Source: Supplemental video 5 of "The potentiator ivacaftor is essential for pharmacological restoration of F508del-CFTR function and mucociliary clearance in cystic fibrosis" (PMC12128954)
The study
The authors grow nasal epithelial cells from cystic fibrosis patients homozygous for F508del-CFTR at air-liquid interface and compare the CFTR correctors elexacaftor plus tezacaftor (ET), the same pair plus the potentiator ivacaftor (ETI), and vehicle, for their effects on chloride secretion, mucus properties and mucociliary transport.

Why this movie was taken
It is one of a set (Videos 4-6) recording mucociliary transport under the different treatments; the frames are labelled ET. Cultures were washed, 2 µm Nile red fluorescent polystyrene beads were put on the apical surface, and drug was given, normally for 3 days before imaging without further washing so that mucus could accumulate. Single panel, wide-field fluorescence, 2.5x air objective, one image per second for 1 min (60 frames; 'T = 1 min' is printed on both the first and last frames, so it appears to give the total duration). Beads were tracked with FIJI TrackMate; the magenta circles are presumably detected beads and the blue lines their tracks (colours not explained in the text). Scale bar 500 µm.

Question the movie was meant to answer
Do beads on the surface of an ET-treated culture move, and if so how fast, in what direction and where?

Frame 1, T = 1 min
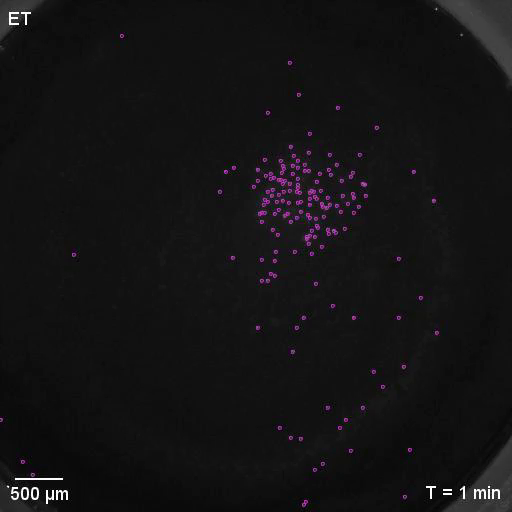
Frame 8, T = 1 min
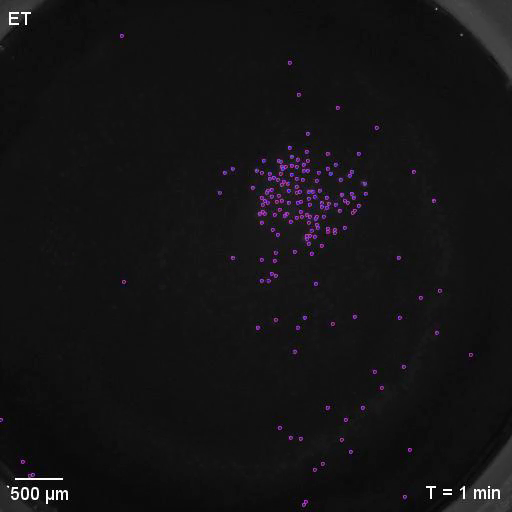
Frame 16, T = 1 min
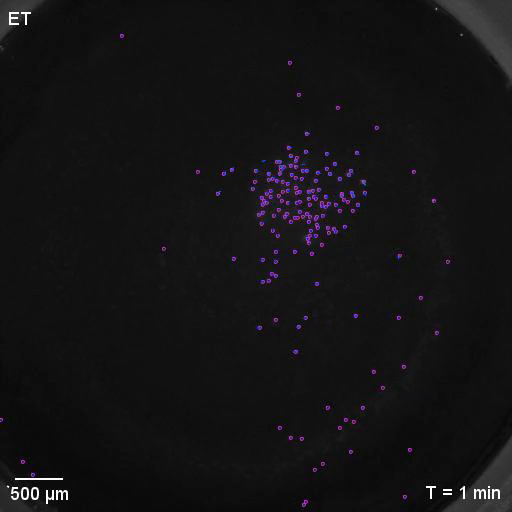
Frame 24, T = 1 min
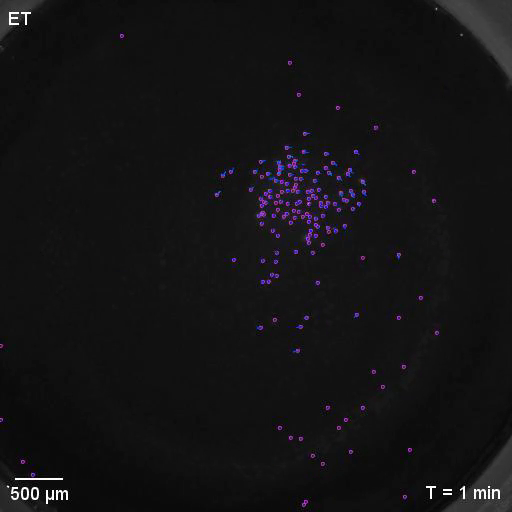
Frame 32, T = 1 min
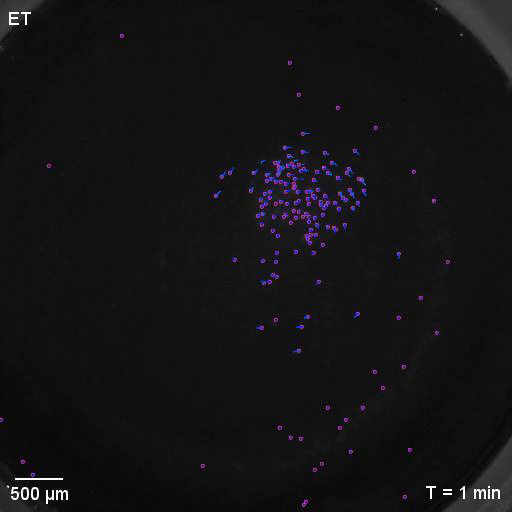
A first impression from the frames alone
The moving mucus ends at a nearly circular border about 1.3-1.4 mm from the quiet centre. Seen: I took the quiet point at the patch's lower margin as origin. The farthest moving beads then lie about 1.0-1.25 mm away. The nearest persistently still beads above the patch, toward the culture's edge and on the lower outer flank all lie about 1.4 mm away. These still beads span roughly a third to a half of the circumference, yet share one radius. Speed just inside is still about 2 µm/s, so motion stops within at most about 0.3-0.4 mm. Inference: a shared radius with fast motion up to the edge fits a discrete round mucus raft slipping past its surroundings, or a round domain of aligned ciliated cells. Randomly scattered stuck patches fit less well. The earlier notes recorded still beads but not their common radius. Few beads sample the border and coordinates were read by eye.

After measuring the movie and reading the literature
Slow mucus whirl stops short of still beads
In one cystic fibrosis nose-cell culture given two of the three drugs, beads at the margin of a slow mucus whirl still move at 1.3-2.3 µm/s while seven beads 0.3-0.7 mm farther out stay still, but seven beads over a third of the circumference cannot show that the border is round or abrupt, and the two halves of the whirl turn at different rates, so it is not one rigid disc.

What cannot be tested comes first. No bead lies between the last moving and the first still beads, and neither cilia, mucus nor focal depth was imaged. The abruptness of the stop, and its cause, are therefore open.

What is seen is a slow whirl off the centre of one ET-treated culture. Of 134 unique marks, 80 move faster than 0.6 µm/s and 36 are still. Speed climbs from 0.7 µm/s at 0.3 mm to 2.0 µm/s at 0.9 mm from the fitted centre. All 14 moving beads at 0.85-1.27 mm still go 1.3-2.3 µm/s. All seven marks at 1.35-1.50 mm stay still for 60 frames, each 0.33-0.68 mm from the nearest mover. The first reader's core numbers hold.

The circle does not. The seven beads cover 128 degrees. Their shared radius beats random scatter (p = 0.002, post hoc) but is almost as regular about the insert's centre (CV 5.2% against 3.8%), and many still beads follow a faint ring near the rim. Separating circles of 1.14 to 1.88 mm all fit.

A single rigid disc must turn at one rate. The upper half turns at 2.24 x10^-3 rad/s and the lower at 1.54, with non-overlapping intervals. With duplicates merged (74 and 21 beads) leave-one-out ranges stay at 2.23-2.27 and 1.50-1.59, and shifting the dividing line changes nothing. A rigid raft is out; a soft sheet is not. Matching fluxes above and below suit eccentric loops, but depend on where the last bead happened to lie.

In the vehicle movie the outermost mover is at 1.22 mm while still beads begin at 1.10 mm in another direction, so its border is not round about its centre; in the ETI movie one nearby still bead leaves the border untested.

The paper reports pooled velocity and no border. Fig 4C shows this patch with still neighbours. Fig S3A shows round bead rings, but enlarged it has moving beads outside one ring, so a bead edge is not a motion edge.

Circular ciliary domains with near-rigid mucus rotation, and immobile beads where ciliated cells are lacking, are known from bronchial cultures (PMC5799192). I read this as another case: a bounded swirl with an undersampled, probably non-circular margin. Reseeding beads at 1.0-1.7 mm and imaging beat direction would decide between a ciliary domain, a soft sheet and a stuck rim.

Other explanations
1. Rigid mucus raft (under 5%); soft, deforming raft (about 10%). For: constant rate 2.37-2.39 x10^-3 rad/s in the upper half from 0.2 to 1.0 mm, fast margin. Against rigid: lower half about 30% slower, robust to leave-one-out and dividing line. Soft raft untested.

2. Peripheral stuck zone concentric with the insert (about 35% as a contributor; compatible with the best explanation). For: faint ring near the rim with many still beads on or just inside it; radius about insert centre nearly as regular; mucus often collects at insert edges (PMC12447859). Against: spread round the swirl centre is slightly smaller.

3. Smooth decline within the unsampled 0.33-0.68 mm gap instead of an abrupt edge (about 35%; compatible with the best explanation). For: nothing samples it; the right and lower outer movers have lower turning rates (1.22-1.69). Against: upper outer movers mostly keep the inner rate.

4. Some still beads lie on cells under a moving layer (about 15%). No depth information; static background texture outside (shift at most 0.15 px, bead-rich controls about 6 px) may itself be cells.

5. Tracking or drift artefact for the main contrast (under 2%). Still and moving beads coexist in the same frames.

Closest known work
Nearest: PMC5799192 (opened by passages). Same: circular ciliary domains from 10 µm to the whole chamber, independent of chamber geometry, often constant angular velocity, beads immobile in areas lacking ciliated cells. Differs: bronchial control, asthma and COPD cultures, cilia mapped. Left as new: only this one CF ET example and its upper/lower rate difference.

PMC4975472 (opened by passages): mucus hurricane with velocity about linear in radius, imposed boundary layer at the wall, variable hurricane radius. A model, axisymmetric.

PMC7242329 (opened by passages): model with localised, swirly and aligned regimes; swirl size scales with ciliary density and mucus viscosity.

PMC12447859 (opened by passages): mucus often accumulates at insert edges and bead transport may differ there.

PMC2705187, PMC2704862 (not opened; search results): CFTR delivery restores mucus transport on CF cultures.

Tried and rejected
First tracker (red minus green) lost moving beads under blue tracks; replaced by ring-template matching, then duplicates merged. One rigid fit to all movers gives RMS 0.24 µm/s and an affine field 0.23, so the pooled fit alone does not reveal the asymmetry; the split does. Background-texture shift cannot decide on a moving layer. My earlier reading of Fig S3A as sharply bounded swirls is withdrawn after enlargement. A mucus-raft literature search gave nothing relevant.

